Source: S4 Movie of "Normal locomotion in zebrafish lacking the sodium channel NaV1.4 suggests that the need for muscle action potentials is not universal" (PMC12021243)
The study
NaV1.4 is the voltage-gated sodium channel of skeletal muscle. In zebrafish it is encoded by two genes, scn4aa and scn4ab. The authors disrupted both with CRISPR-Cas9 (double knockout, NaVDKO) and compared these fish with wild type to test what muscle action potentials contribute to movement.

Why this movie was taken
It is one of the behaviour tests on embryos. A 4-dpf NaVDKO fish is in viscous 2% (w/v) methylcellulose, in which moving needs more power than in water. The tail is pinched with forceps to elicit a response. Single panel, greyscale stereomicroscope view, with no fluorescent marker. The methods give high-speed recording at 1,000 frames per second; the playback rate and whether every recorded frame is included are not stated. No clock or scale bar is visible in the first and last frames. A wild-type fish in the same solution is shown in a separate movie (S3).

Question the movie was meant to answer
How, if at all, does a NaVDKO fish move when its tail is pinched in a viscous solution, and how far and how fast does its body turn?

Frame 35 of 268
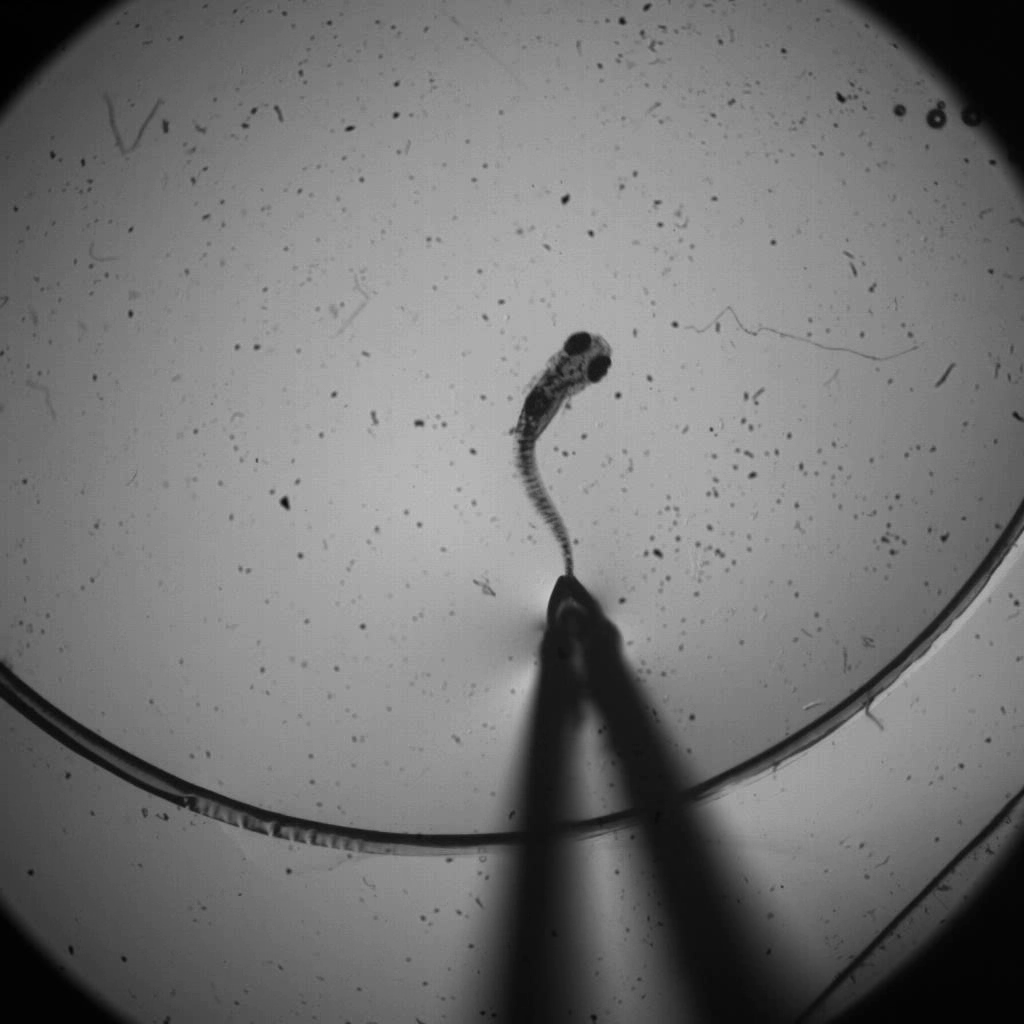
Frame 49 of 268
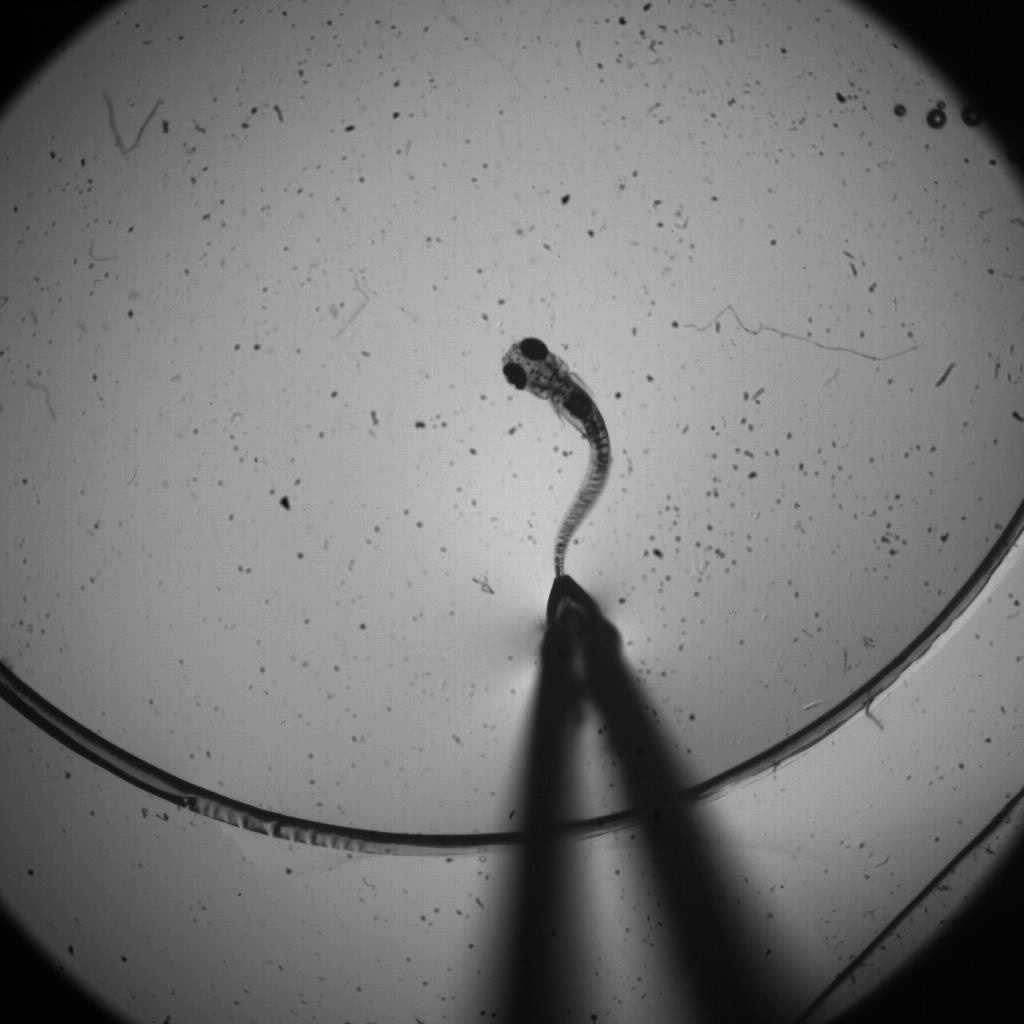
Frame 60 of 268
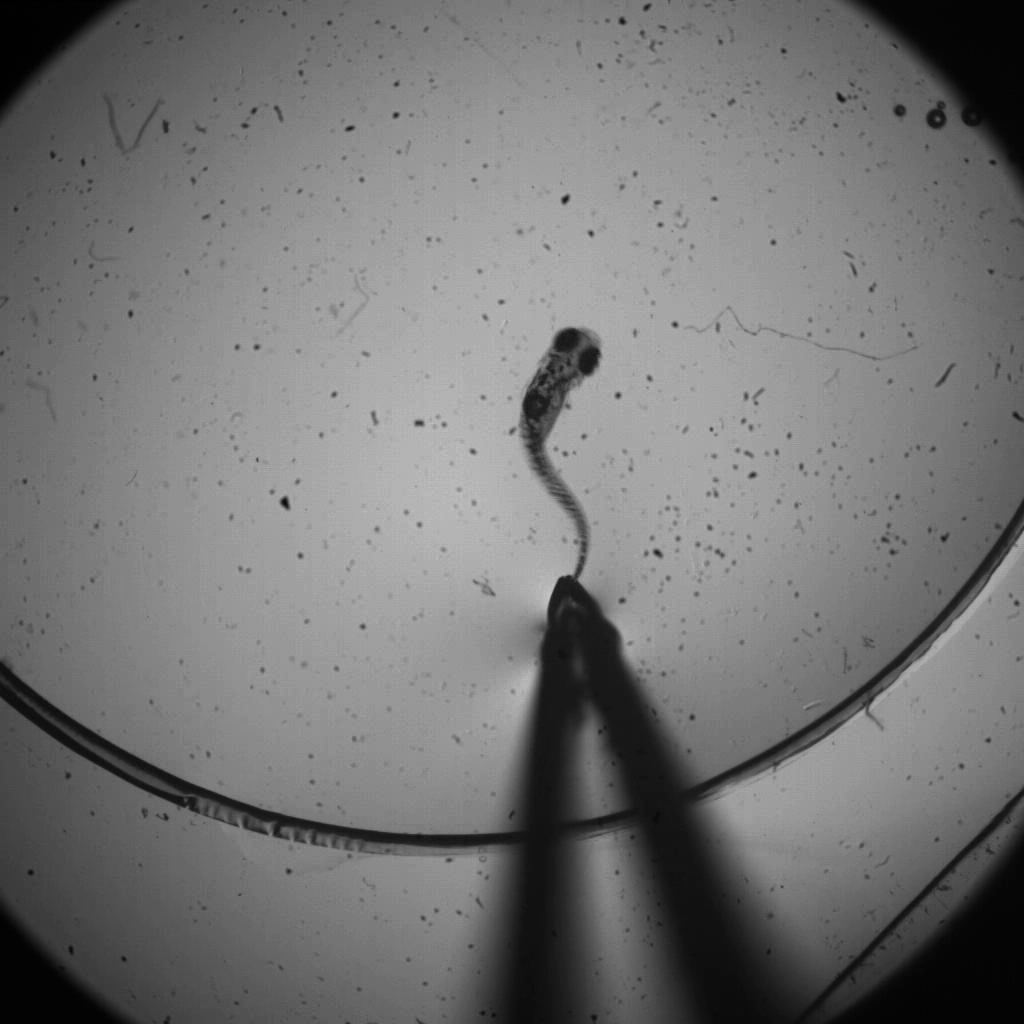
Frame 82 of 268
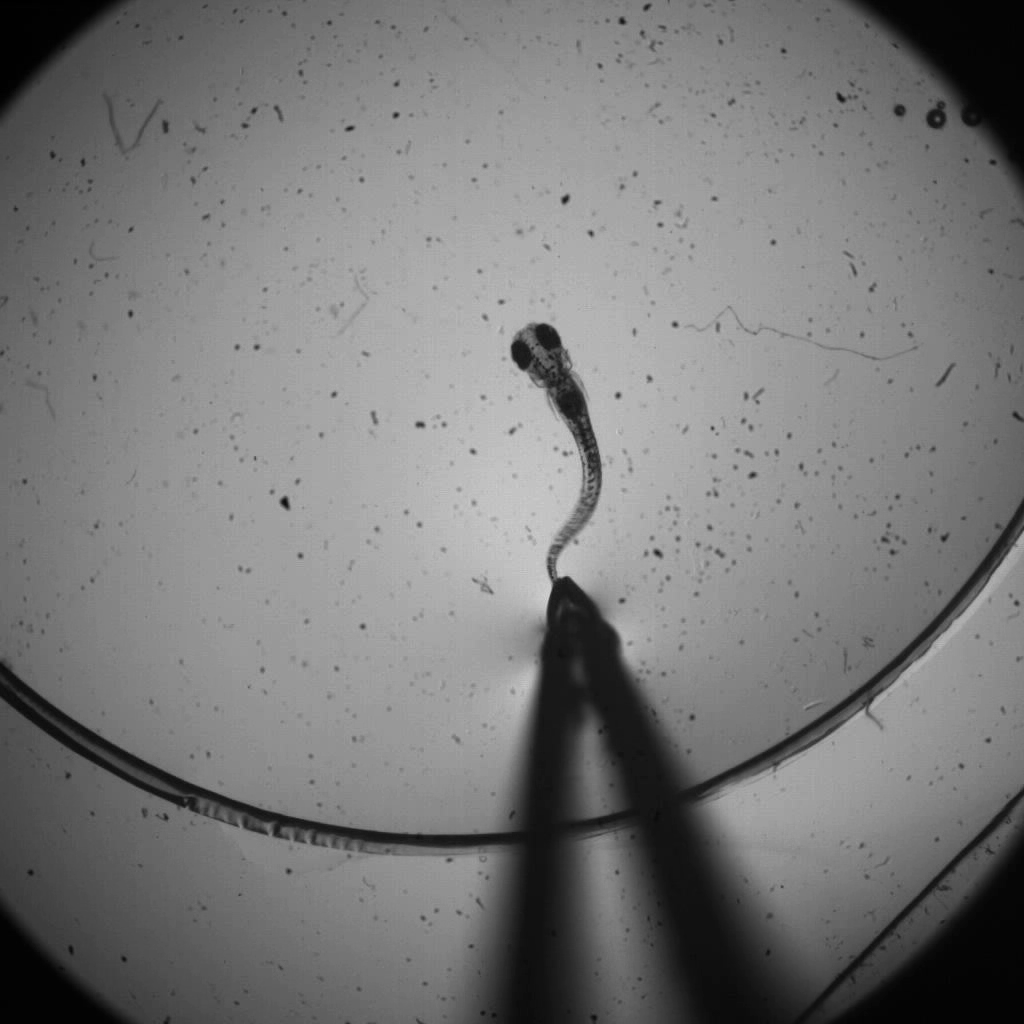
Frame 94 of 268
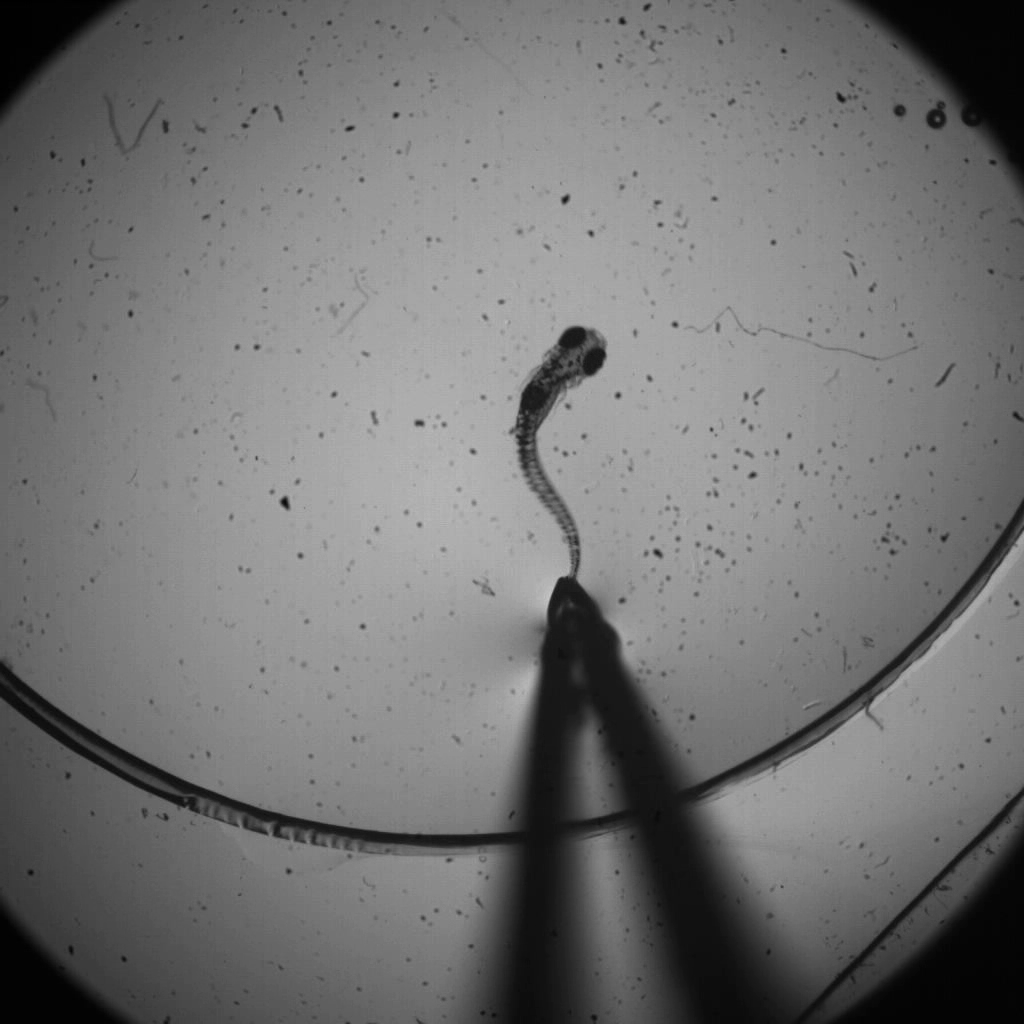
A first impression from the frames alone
Fish with both NaV1.4 genes disrupted makes about 13 fast alternating turns against viscous drag. Seen: after the pinch the body makes repeated left-right bends, each passing toward the tail. The head reaches about 25-75° from the resting axis at peak rates of about 7-11° per frame, with no early collapse. Known: in textbook vertebrate muscle, NaV1.4 action potentials link the endplate potential to contraction, so their loss should cause paralysis or marked weakness. Inference: distributed synaptic depolarisation may engage CaV1.1 directly. Slow fibres or residual sodium current are not excluded by this movie.

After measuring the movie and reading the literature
Fish without muscle sodium channels still thrash strongly
In one movie, a 4-day-old zebrafish with both muscle sodium-channel genes disrupted makes 13 strong left-right turns in syrupy fluid, the first six much like those of the one normal fish filmed the same way; this is the main result of the source paper, and another group found the same in adult fish.

A vertebrate muscle that has lost its sodium channel should fail, because the action potential normally carries the signal from endplate to contraction. The one knockout embryo in this movie plainly does not fail. After the pinch it starts turning at frame 11 and reaches 13 alternating extremes by frame 221, 21-68° from rest, with peak rates of 7-10° per frame. The curvature map and the frames show bends travelling from front to tail, though the lag test alone is ambiguous. The lamp flicker, 8.33 frames per cycle, fits a true 1,000 frames per second if it is 120 Hz, and no frames repeat. The forceps jitter correlates with head angle (0.52) but is far too small to drive the body. The first reader's description is right, with slightly high angles.

The wild-type movie in the same medium gives the needed comparison, one fish against one. For the first six turns the two are close in swing, interval and peak speed. After that the wild type rolls onto its side, so later turns cannot be compared. The knockout's later turns come more slowly, with longer holds, before it stops; yet some of the largest and fastest swings are late. This reads best as the end of a struggle, not weakness. Two other knockout movies, seen by eye, also show strong bends.

The movie cannot test mechanism. The first reader's explanation, direct engagement of the voltage sensor by distributed synaptic depolarisation, is the source paper's own proposal. The paper plots this experiment in S3 Fig and finds no difference in first-turn angle or turn speed. It reports no sodium or calcium current in mutant myocytes, no compensation by other channels or endplates, and calcium rises in isolated wild-type fast fibres under tetrodotoxin. Its Discussion argues against slow fibres, since fish without working fast fibres swim much slower. The direct step is supported by simulation. An independent group, using different alleles, found normal adult escape and tetrodotoxin-insensitive calcium transients. The first reader's caveats about slow fibres and residual current are fair for the movie alone but largely answered elsewhere.

Two limits of the published analysis: it covers about 50 ms and the first turn, and S3C/D show about 14-15 points per group where the legend says 10 and 9. Turn speeds in S3D also look high against S3B and against this fish.

Conclusion: a real observation, correctly interpreted as far as the published evidence goes, but it is the headline of the source paper and was later independently supported. Long-bout performance under load is the only part not analysed, and evidence for a deficit there is weak.

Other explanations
1. Slow fibres, which lack Na current anyway, do the work: about 4%. For: not excluded by this movie. Against: fish lacking fast-fibre AChR swim much slower (stated in the source Discussion; that paper not opened); slow fibres are a small part of trunk muscle and serve weak movement (PMC11697752); first six turns here match wild type.
2. Residual or substitute sodium or calcium current: about 4%. For: a reviewer raised other scn genes; Methods say the RNA-seq used adult muscle from two wild types and one mutant, while the S4 Fig title says embryos, so 4-dpf transcripts are less certain. Against: myocyte Na and Ca currents absent, and independent alleles agree.
3. Forceps drag, playback or splicing artefact: under 1%.
4. The movie fish is mis-genotyped: 1-2%, not testable here; the paper's population data agree with it.
For the late slowing (added observation): ordinary end of a struggle or tail release, about 75%; use-dependent weakness from lack of Na channels, about 5-10%; geometry, drag or unknown, the rest. Against weakness: two of the largest swings (92° and 97°) are late, peak speed at the twelfth extreme is the highest (10.0°/frame), the hold there is only 6 frames, and the wild type also shows holds of 6-12 frames, though mostly while rolled.

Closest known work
Nearest: PMC12021243 (source, opened): same line, same movie, same conclusion.
PMC12604801 (PLoS Biol Nov 2025, opened in passages): independent ENU alleles of scn4aa and scn4ab; adult C-bend and 40 ms swim not different from controls; TTX-insensitive Ca transients. Differs: adults rather than 4 dpf, no methylcellulose in the passages read.
PMC11697752 (opened in passages): fast-muscle recruitment with movement strength in larval zebrafish; bears on the slow-fibre rival.
PMC12646802 (search opening only): Ca-permeable AChRs in slow muscle aid movement at 1-3 dpf; bears on slow fibres, not NaV.
PMC9592714 (search opening only): fast and slow fibre receptors differ in drug sensitivity.
Left as new: only the description of turns after 50 ms in one fish; no new biological claim.

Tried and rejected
Head angle from the principal axis of an opened body mask: rejected because the mask took in trunk and jumped; replaced by rotating-template tracking. Cross-correlation for wave direction: ambiguous in the knockout (+0.63 at +9, -0.69 at -4), and at the search edge in wild type (0.86 at +12, -0.94 at -1), so not used. Wild-type angles after frame 92 are unreliable for lateral bending because the fish rolls. One script stopped after partial output; the forceps test was rerun. S1, S2, S9 and S10 were judged by eye only.

